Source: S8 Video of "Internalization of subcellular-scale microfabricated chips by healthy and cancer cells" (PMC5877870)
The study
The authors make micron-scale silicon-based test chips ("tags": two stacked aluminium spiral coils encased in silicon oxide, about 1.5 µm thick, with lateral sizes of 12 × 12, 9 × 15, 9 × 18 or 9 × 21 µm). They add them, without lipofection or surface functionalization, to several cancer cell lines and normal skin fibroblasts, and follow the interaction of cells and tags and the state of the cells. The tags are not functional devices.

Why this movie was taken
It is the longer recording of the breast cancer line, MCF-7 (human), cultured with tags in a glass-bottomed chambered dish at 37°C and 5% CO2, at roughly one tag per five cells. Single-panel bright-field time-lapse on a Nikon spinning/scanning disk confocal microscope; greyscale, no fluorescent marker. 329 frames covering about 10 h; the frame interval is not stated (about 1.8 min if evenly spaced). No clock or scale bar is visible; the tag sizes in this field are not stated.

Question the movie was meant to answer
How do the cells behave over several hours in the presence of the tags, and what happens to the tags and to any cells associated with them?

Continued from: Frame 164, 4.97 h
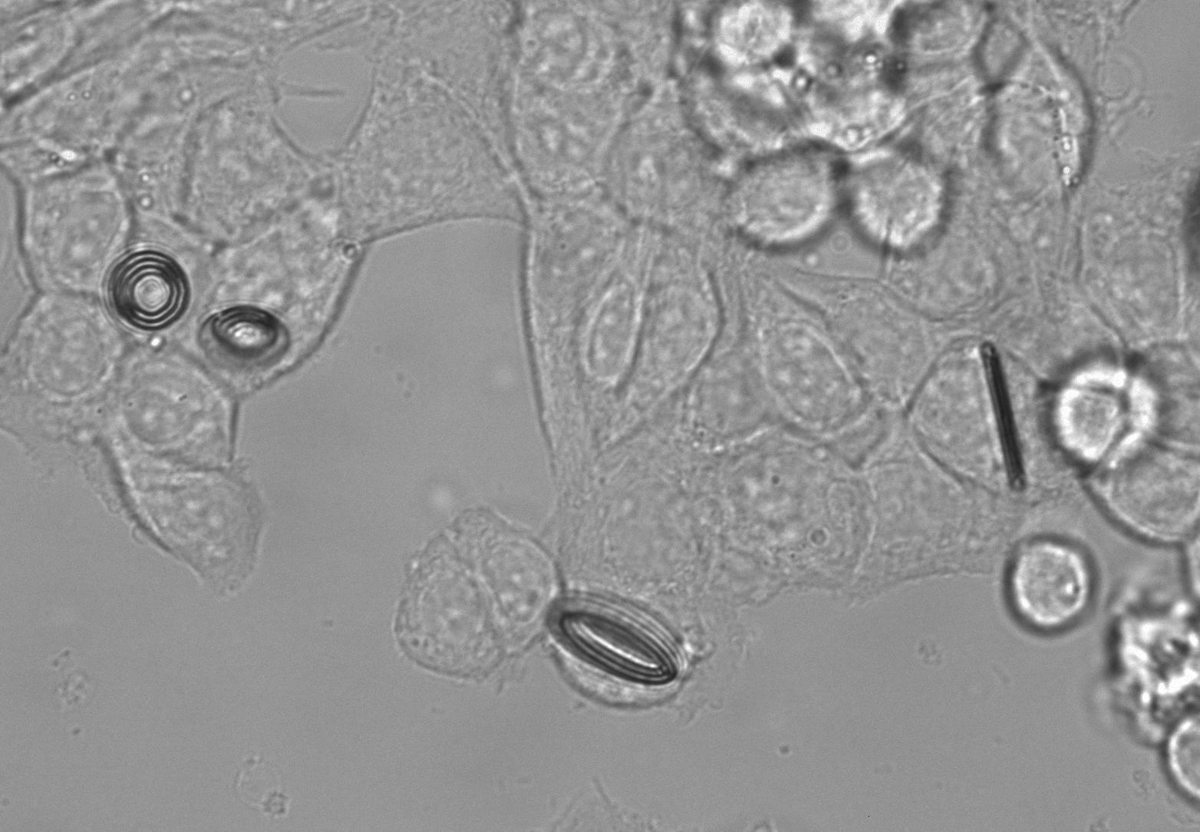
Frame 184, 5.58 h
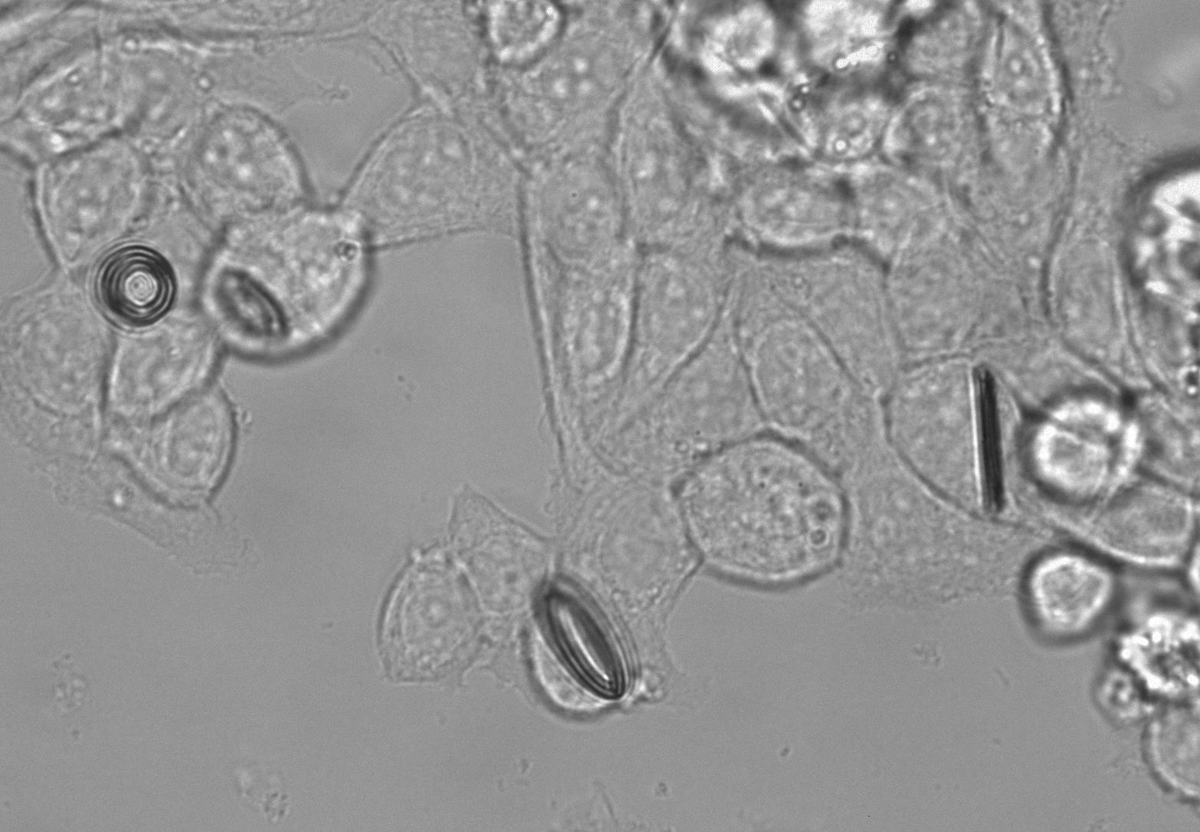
The tag-carrying cell on the right of the lower-left MCF-7 island is rounding up. From about 5.27 h its flat, taut outer edge becomes a thick, domed border, while its tag turns from near-horizontal to steep, wholly inside the outline. Rising cortical tension, perhaps at mitotic entry, could do this; simple contraction could too, as no metaphase plate is visible. That the tag stays within the rounding body favours uptake.

An untagged cell at the sheet's lower edge does the same from about 5.4 h, becoming a large granular oval without a clear nucleus, so it is also a mitotic candidate.

The daughters born by 4.79 h flatten between 5.18 and 5.58 h and expose nuclei, as expected when adhesion rebuilds after mitosis. The island's outward lobe retracts by 5.27 h, then partly re-spreads. The long tag steepens again as its cell stays compact, and the edge-on tag swings upright. The other island tag stays face-on. At the right margin a large, round, vacuolated body enters by about 5.5 h, probably a dying cell; no tag is visible in it. No tagged cell has visibly divided or lysed.

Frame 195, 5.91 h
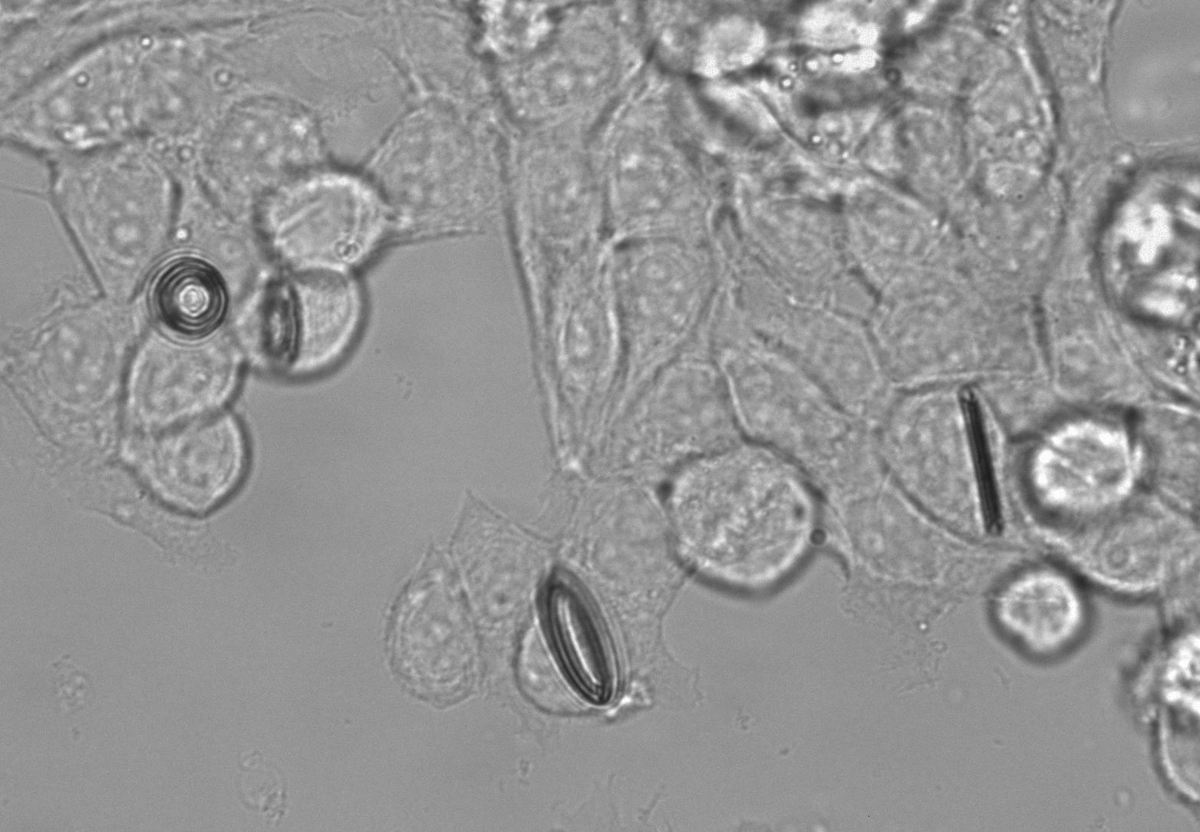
A tag-carrying MCF-7 cell divides, the first seen here. The cell that rounded on the right of the lower-left island is still one body at 5.64 h; at 5.67 h its free edge draws in to a waist, and by 5.70 h two round bodies share a narrow boundary. The upper one is irregular and blebbed, then smooths by 5.79 h, as cortical blebs often do around cytokinesis. The earlier rounding was therefore mitotic, and the step from rounding to furrow took only about 0.4 h. Chromosomes cannot be made out beside the tag.

The tag lay to one side of the waist and passes whole to the lower daughter, swinging upright near that daughter's inner side. A rigid object cannot be shared, so the actomyosin ring probably closed beside it. Its retention favours uptake, though firm surface attachment remains possible.

The untagged round cell at the sheet's lower edge shows an oblique plate-like band by about 5.85 h, consistent with metaphase. Below the face-on tag, two island cells contract and thicken. The edge-on tag leans slightly within its spread cell, which remains intact.

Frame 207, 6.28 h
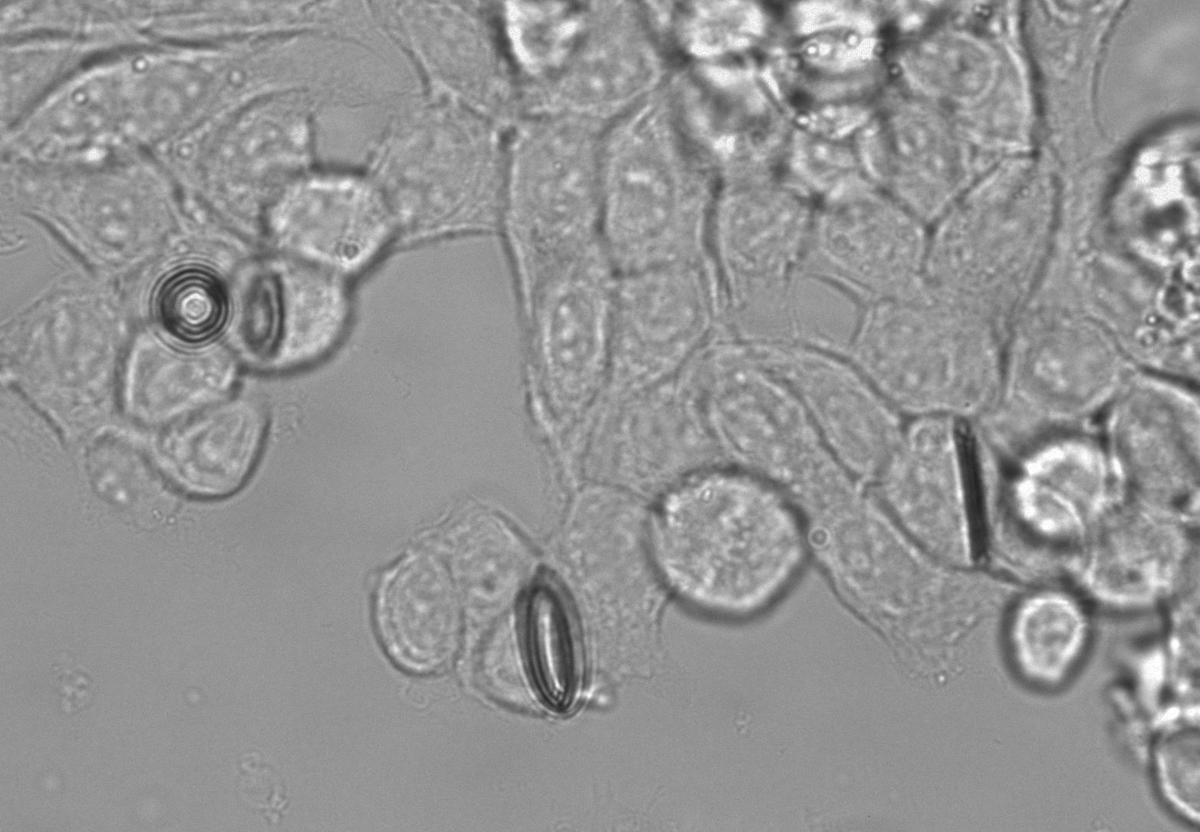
The MCF-7 sheet is under enough internal tension to tear open locally even as its free edge advances. A small gap between cells beneath the upper-right pile widens from about 6.04 to 6.22 h into a straight-sided polygon spanned by thin strands. Its neighbours probably contract against weak junctions. By 6.28 h its outline has softened and it looks smaller, perhaps as new lamella enters. The cell below the edge-on tag elongates outward behind a thin lamella.

The daughters of the tag-carrying cell have hardly re-spread. The tag-free upper one becomes more angular where it meets neighbours, but the lower one keeps its thick, domed border about 0.6 h after the furrow. Its cortex is probably still tense and its adhesions not yet rebuilt. The tag stays beside its inner face, and whether the load slows this recovery cannot be told from one cell.

The untagged round cell remains undivided about 0.9 h after rounding, and its plate-like band is no longer clear, so metaphase is less certain. Around the long tag, cells draw in their pointed lamellae and the tag steepens; the edge-on tag reaches upright by about 6.10 h, then leans slightly. No tagged cell visibly lyses.

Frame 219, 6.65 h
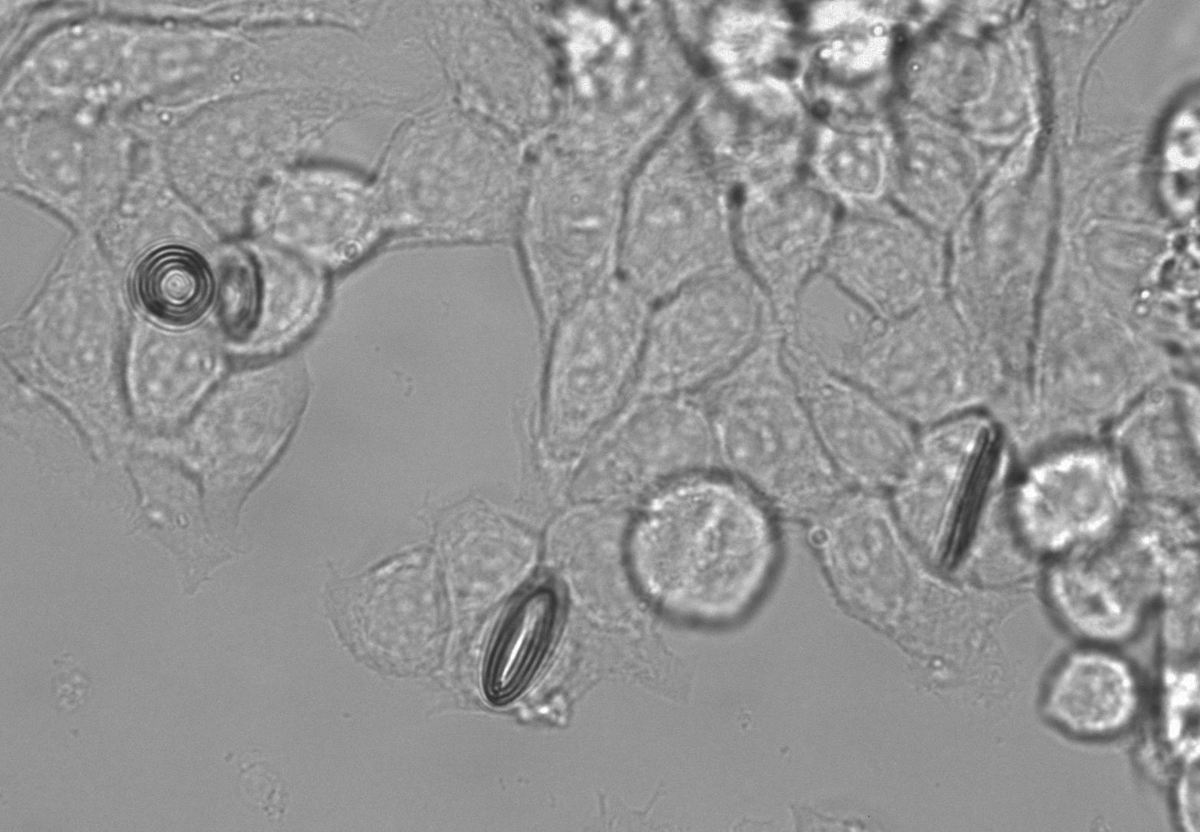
The contracted edges of the MCF-7 islands are spreading again, so their earlier pulling-in was reversible. Beside the long tag, the smooth, thick-edged cell puts out fine protrusions by 6.40 h and then flattens into a ruffled lamella. Below the face-on tag, the two thickened island cells flatten by 6.65 h and reach onto open glass with pointed lamellae. Renewed actin protrusion and integrin adhesion probably outweigh cortical contraction here.

The long tag swings through vertical by about 35°, mostly between 6.34 and 6.52 h as its neighbour spreads, so shifting traction probably turns it. The edge-on tag rotates more steadily and opens slightly, while its cell stays flat and intact.

The large untagged round cell again shows an oblique plate-like line from about 6.59 h, which revives metaphase as a reading. It is still undivided about 1.3 h after rounding, perhaps delayed in mitosis. The tag-inheriting daughter keeps its thick outer border, so its re-spreading is slow. No tagged cell visibly lyses.

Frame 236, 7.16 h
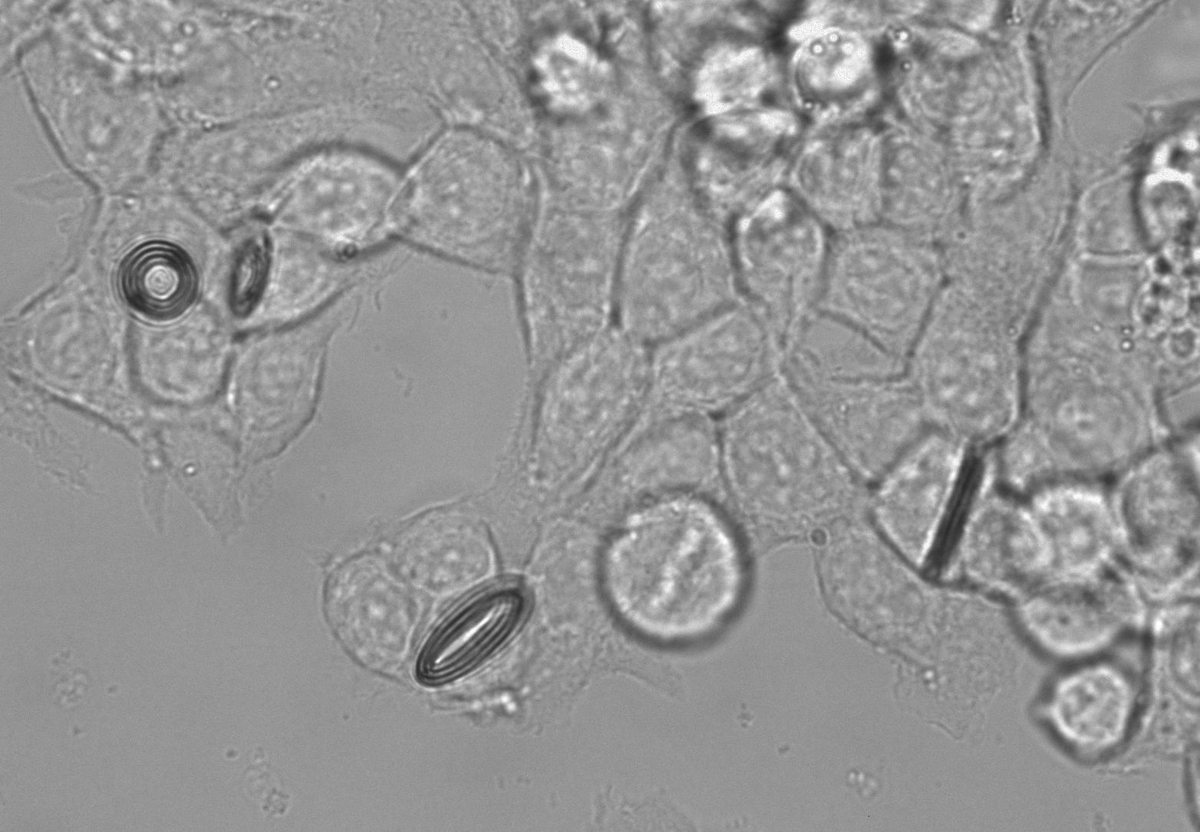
The tag-carrying daughter in the left-hand MCF-7 island now re-spreads properly. Its thick, domed border persists until about 6.98 h, then gives way to an angular, flatter outline with fine protrusions over open glass by 7.16 h. Adhesion has probably rebuilt and cortical tension fallen, more than an hour after the likely division, and its tag, briefly narrowed, stays with it.

Beside the long tag, the two flat neighbours lose their ruffled lamellae from about 6.74 h and become compact and smooth-edged, so their earlier spreading was temporary. The tag turns about 20° toward horizontal, fastest between 6.83 and 6.89 h, perhaps as their contraction shifts the load on it.

The large untagged round cell keeps its oblique plate-like line but remains undivided about 1.8 h after rounding, favouring prolonged metaphase. The gap beneath the upper-right pile partly fills with thin lamella. The edge-on tag leans by 6.89 h, then steepens; its cell stays intact, pressed by crowding neighbours.

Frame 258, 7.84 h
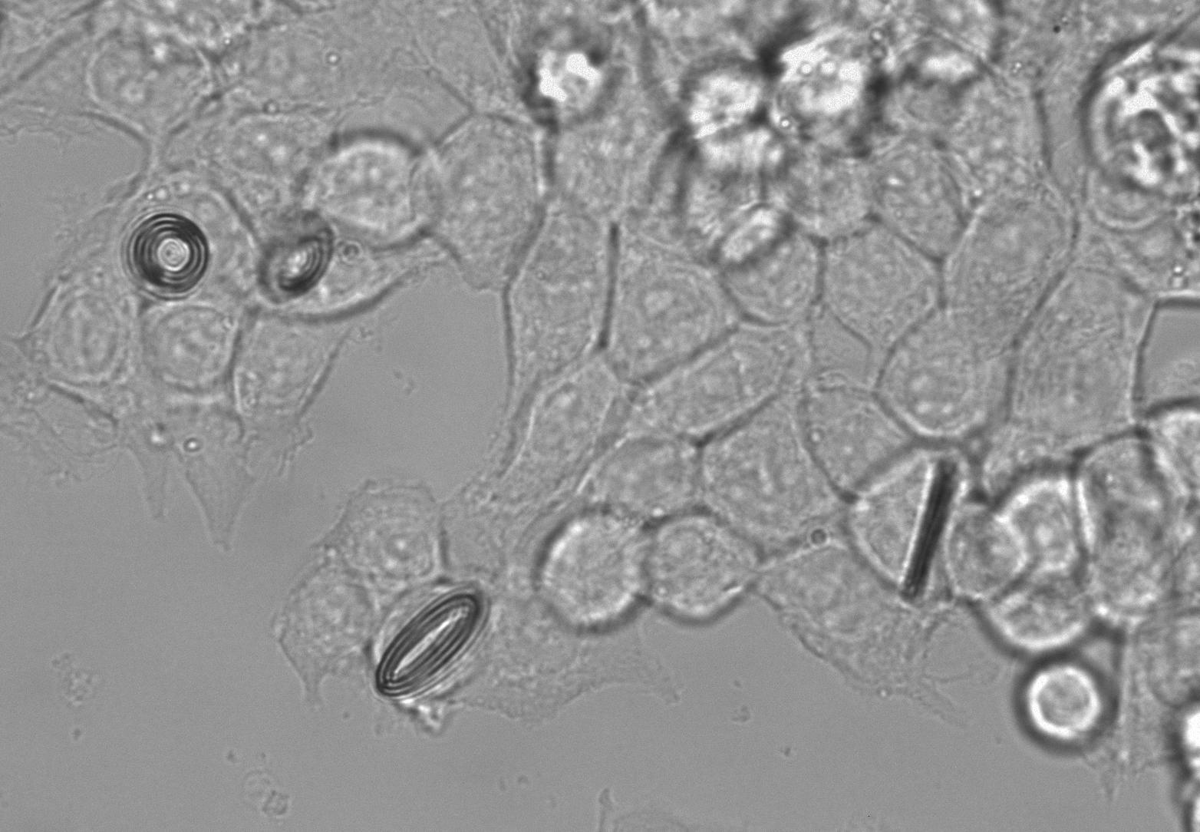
The large untagged MCF-7 cell finally divides, confirming that it was in mitosis. At 7.20 h its oblique plate splits into two parallel chromosome masses, which lie at opposite ends of a lengthening cell by 7.23 h; a furrow cuts between them at 7.26 h and two round daughters are distinct by 7.29 h. Segregation is at right angles to the plate, as a bipolar spindle requires. About 1.8 h passed between rounding and anaphase, with a steady, clear plate only from about 6.6 h, so much of the delay probably preceded full chromosome alignment. The daughters stay joined to each other and the sheet, and by 7.84 h their borders thin slightly, as expected when early re-adhesion begins.

Beside the long tag, the outer neighbour stays compact until about 7.62 h, then flattens with fine protrusions by 7.71 h. The tag dips toward horizontal by 7.50 h and swings back as this spreading returns, again suggesting traction steers it. The inherited tag opens from narrow to broadly tilted, still inside its daughter. The edge-on tag steepens gradually while its cell stays intact.

At the right margin, the large, round, vacuolated body present since about 5.5 h moves further into view beside a group of clear vesicles. It has not fragmented, but is probably a dying cell; no tag is visible in it.

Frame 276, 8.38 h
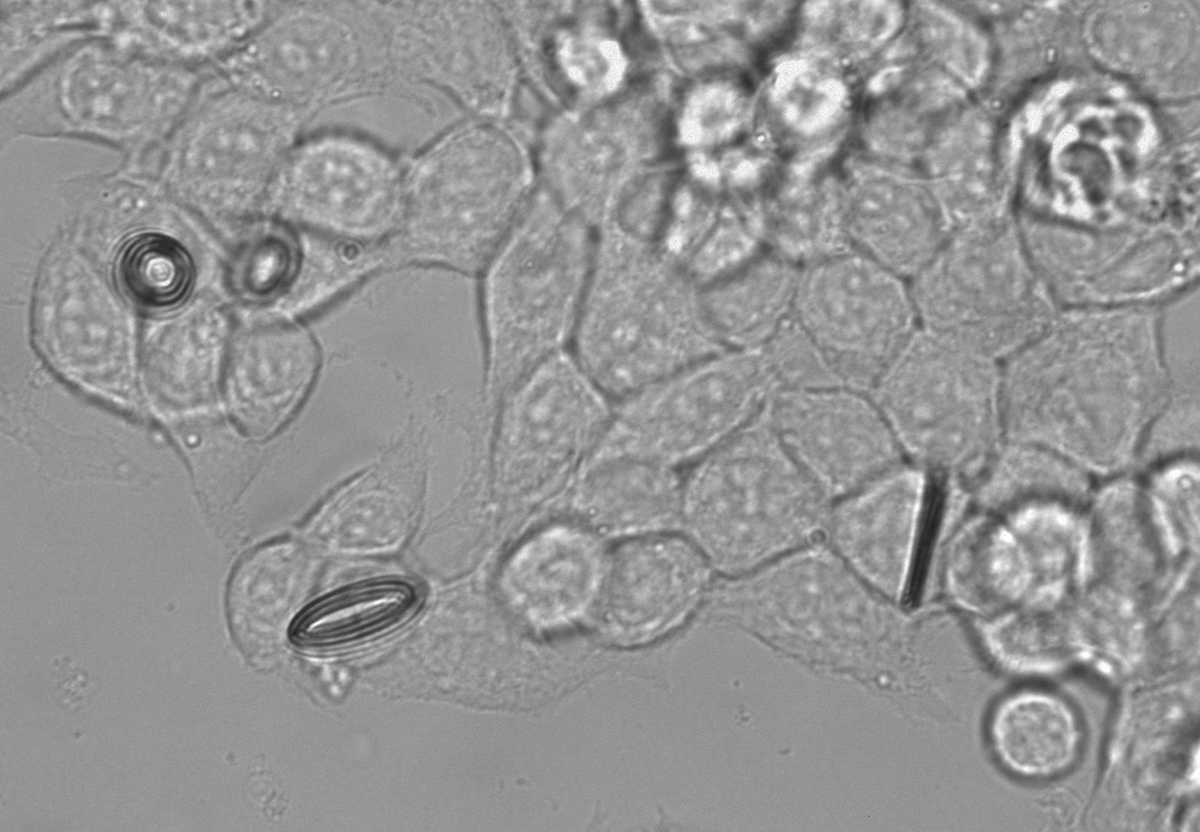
The left-hand MCF-7 island contracts again. Its cells keep pointed lamellae on open glass until about 8.02 h, then withdraw them, first along the outer flank by 8.11 h and then in the right-hand cell by 8.29 h. This leaves a smooth, scalloped border and one thin tail, probably as actomyosin tension outlasts weak front adhesions. Both island tags stay with their cells.

Beside the long tag, the outer neighbour also becomes smooth-edged while the upper one elongates. The tag swings toward horizontal, fastest between 8.02 and 8.11 h. This fits pulling by neighbours, but the forces themselves are not visible.

Within the sheet, cells above the edge-on tag become more polygonal: an elongated cell shortens, and the thick, curved border beneath its neighbour thins, probably as junctional tension evens out. One daughter of the prolonged mitosis flattens and shows its nucleus, while its sister stays round. The edge-on tag's cell remains intact. The vacuolated, probably dying body shifts inward over or against the sheet.

